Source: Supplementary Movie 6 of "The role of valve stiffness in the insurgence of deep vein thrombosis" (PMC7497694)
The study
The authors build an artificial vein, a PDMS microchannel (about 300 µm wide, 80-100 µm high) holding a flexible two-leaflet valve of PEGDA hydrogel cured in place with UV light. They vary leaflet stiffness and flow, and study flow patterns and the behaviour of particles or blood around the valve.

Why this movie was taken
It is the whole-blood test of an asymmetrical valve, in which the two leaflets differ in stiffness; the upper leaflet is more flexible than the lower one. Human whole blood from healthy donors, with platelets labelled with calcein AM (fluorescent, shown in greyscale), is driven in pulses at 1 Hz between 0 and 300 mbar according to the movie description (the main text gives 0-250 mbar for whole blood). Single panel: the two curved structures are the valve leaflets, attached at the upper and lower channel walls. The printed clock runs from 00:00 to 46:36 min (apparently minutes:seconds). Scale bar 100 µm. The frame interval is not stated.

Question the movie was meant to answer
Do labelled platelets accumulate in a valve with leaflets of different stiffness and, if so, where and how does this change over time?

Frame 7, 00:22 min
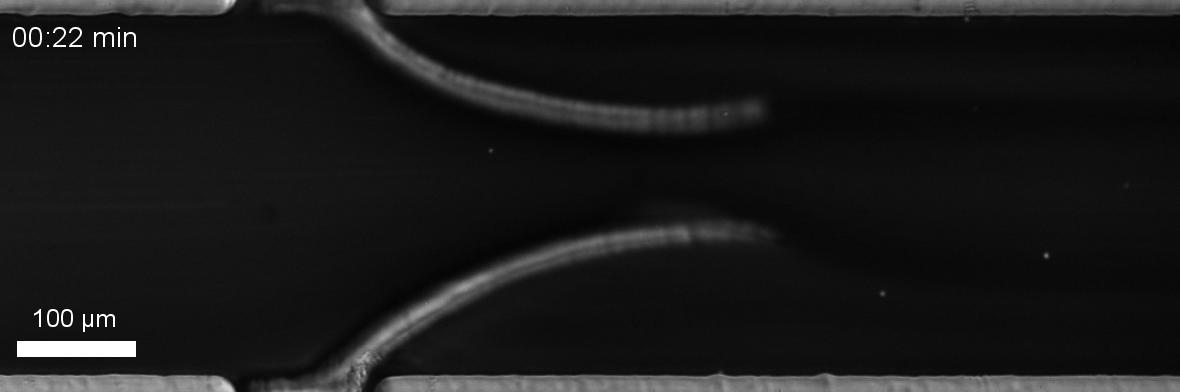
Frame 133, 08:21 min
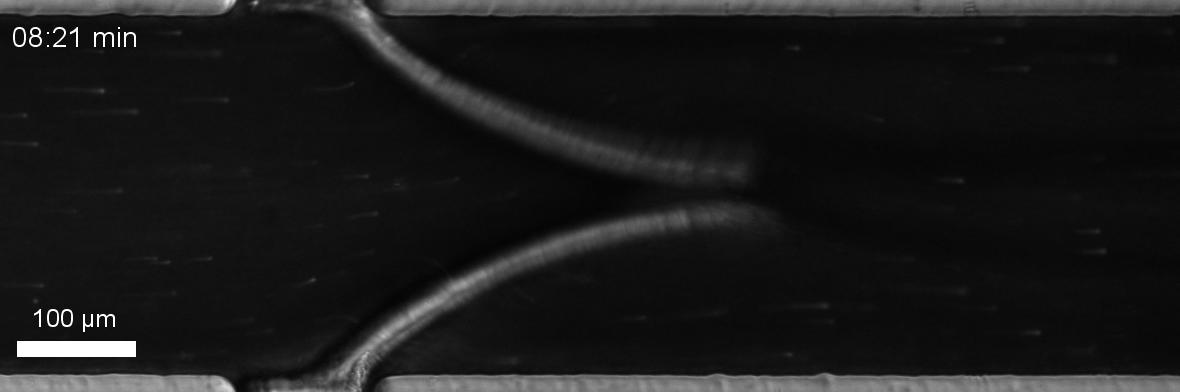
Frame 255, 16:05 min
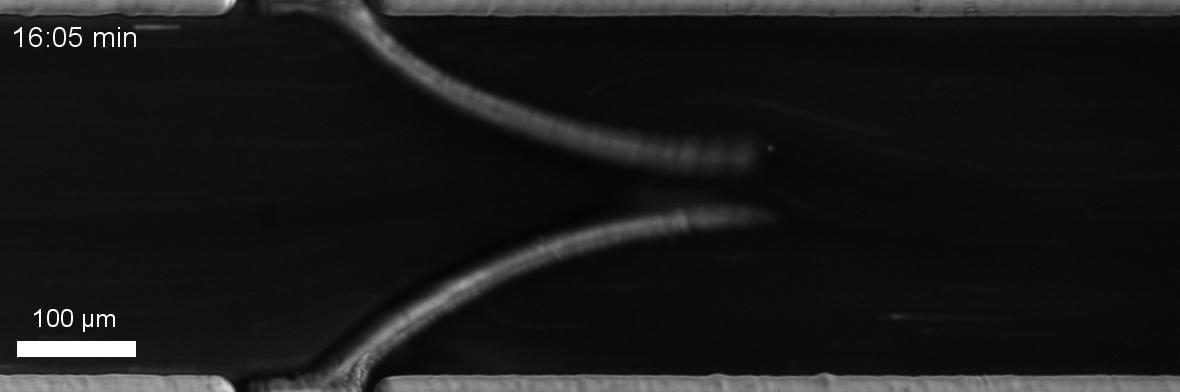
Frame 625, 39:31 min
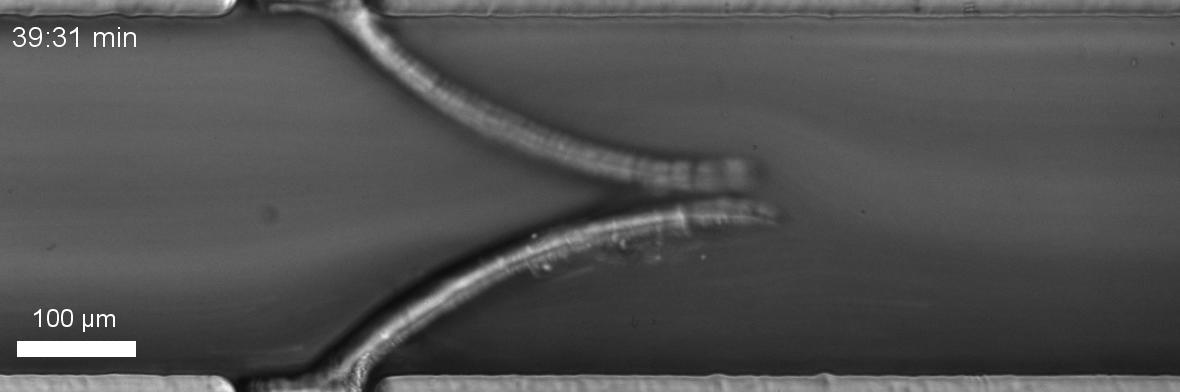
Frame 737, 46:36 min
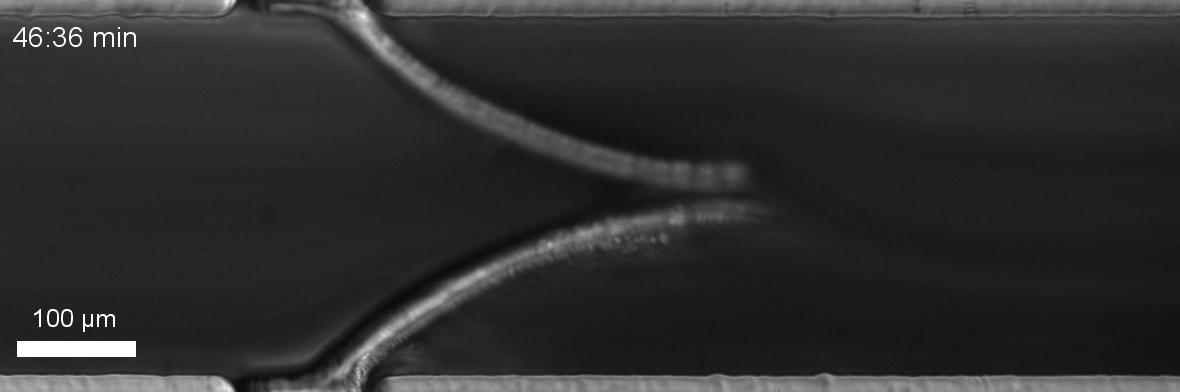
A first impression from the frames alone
Capture starts after about ten minutes and stays almost entirely on the less mobile leaflet. Frames: the stiffer leaflet has no lasting attachments at 00:00-09:22. Small smeared tufts appear on its pocket face at 10:38, 11:54 and 14:41. A fringe is present at 33:11, before the blood brightens, and clumps persist to 46:36. The flexible leaflet shows nothing comparable in focus, although the same blood reaches both. The deposit sits on the moving outer half, not in the deepest corner, so pure stasis is an incomplete explanation. Inference: slow recirculation behind the less mobile tip may deliver and retain platelets, and the delay may be protein conditioning of the hydrogel or platelet activation. A chance sticky clump or a different hydrogel surface on the stiffer leaflet could also explain it. The authors expected stiffness-dependent capture; the delay and the position along the leaflet are what deserve a second look.

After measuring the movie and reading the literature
Clot starts at ten minutes behind stiff leaflet
In the one available blood movie of a model vein valve with a floppy and a stiff leaflet, material begins to stick behind the stiff leaflet after about ten minutes and is not seen sticking behind the floppy one, but in the same paper's one bead movie of such a valve the deposit forms behind the floppy leaflet, so stiffness alone may not decide the side.

The cause could not be tested: this is one blood device with no replicate, side swap or surface control. What follows is what one movie shows.

The authors asked whether blood accumulates unevenly when leaflets differ in stiffness. The first reader saw capture begin after about ten minutes on the stiffer, less mobile leaflet.

That observation holds. I straightened each leaflet and counted new texture on its pocket side. Before ten minutes neither carries a lasting deposit. At frame 161-167 (10.1-10.5 min, depending on threshold) the lower leaflet steps above baseline and stays there in 112 of 112 open-phase frames to 33.8 min; the upper does so in 3 of 112, by at most 7 px. Closed-phase frames are noisier and support the side weakly: lower exceeds upper in 45 of 69, although only the lower median rises at onset. Focus is an unlikely reason, since the upper edge is sharper and grafted, blurred lower texture is detected there. Late upper signal follows blood brightness and is mainly optical. Near the tip the lower leaflet moves 28 px, the upper 72.

Two details differ from the first reader: the first, outer tuft is partly lost, and the lasting clump lies near mid-leaflet.

A general rule that the less mobile leaflet captures is not supported: it fits 1 of 2 asymmetric movies. With beads, the mass forms at once behind the leaflet that moves more, as Fig. 5 shows. The paper calls blood and bead results remarkably similar; I found no mention that the sides are opposite. The two movies also differ in device, fluid and pressure, so no single factor can be blamed. A later study from the same group put resting platelets on the lumen side of the flexible leaflet, with pocket deposits only after thrombin or histamine. Inference: capture here may wait for activation or surface conditioning. Chance nucleation and a different surface remain open.

The paper already shows the one-sided pocket deposit (Fig. 6c) and its growth from 20 min (Fig. 6d), not the ten-minute onset. Its exponential fit uses 20, 30 and then 40-42.5 min, spanning a brightening of the blood at about 34 min. Before that my counts fit a line or a slow exponential, and the steep part starts with the brightening. Late counts at overlapping brightness are higher, so some growth is probably real (n=2 against 7 frames), but the curve's shape should not be relied on.

Verdict: real and mostly published; the opposite sides merit a controlled repeat.

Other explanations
1. Chance nucleation on one leaflet (25%). For: one device, abrupt onset in one tuft, opposite side in Movie 4, and a nominally symmetric valve (Movie 5) is uneven (834-1620 vs 312-601 bright px). Against: more than one site on the lower leaflet and none detected on the upper to 33.8 min.
2. Different hydrogel surface (25%). For: asymmetric leaflets are cured separately, with stiffness set by composition or UV dose. Against: in Movie 4 the longer-exposed leaflet is the cleaner one, though beads stick by other forces; surface was not measured.
3. Focus or visibility artefact (under 5% for side and onset). For: closed-phase counts are weak and the blood brightens at 34 min. Against: open-phase 112 of 112, graft control, sharper upper edge, onset 24 min before brightening. Visibility does confound the late growth curve.

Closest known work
Nearest: PMC7497694 (source, opened): same deposit, side visible, growth plotted; what is left is the onset time and the opposite sides. PMC10174463 (opened in part): same kind of PEGDA valve with endothelium and pulsed reconstituted blood. Same: deposit depends on leaflet mobility; pocket deposits after thrombin or histamine. Differs: resting platelets attach at once, peak within 1 min, lumen side of the more flexible leaflet, none in the pocket; 5-min runs would miss a 10-min onset. PMC11797557 (not opened; abstract opening only): pocket flow forms VWF-platelet tangles. PMC6398833 (not opened; abstract opening only): simulated valve elasticity lesions.

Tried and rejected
Plain texture metric: same direction, contaminated by leaflet edge; replaced. First count script failed. Closed-phase count: too noisy to confirm the side frame by frame, though the lower median steps at onset. Early lumen-side capture at the lower tip: rejected, present from 00:07. Onset through altered valve motion: no clear change. Upper deposit after 34 min: mainly optical. Purely optical late growth: disfavoured, but only two rising frames at matched brightness. Every second frame was decoded (7.6 s), so with phase matching onset is good to about 15-30 s for a given threshold.

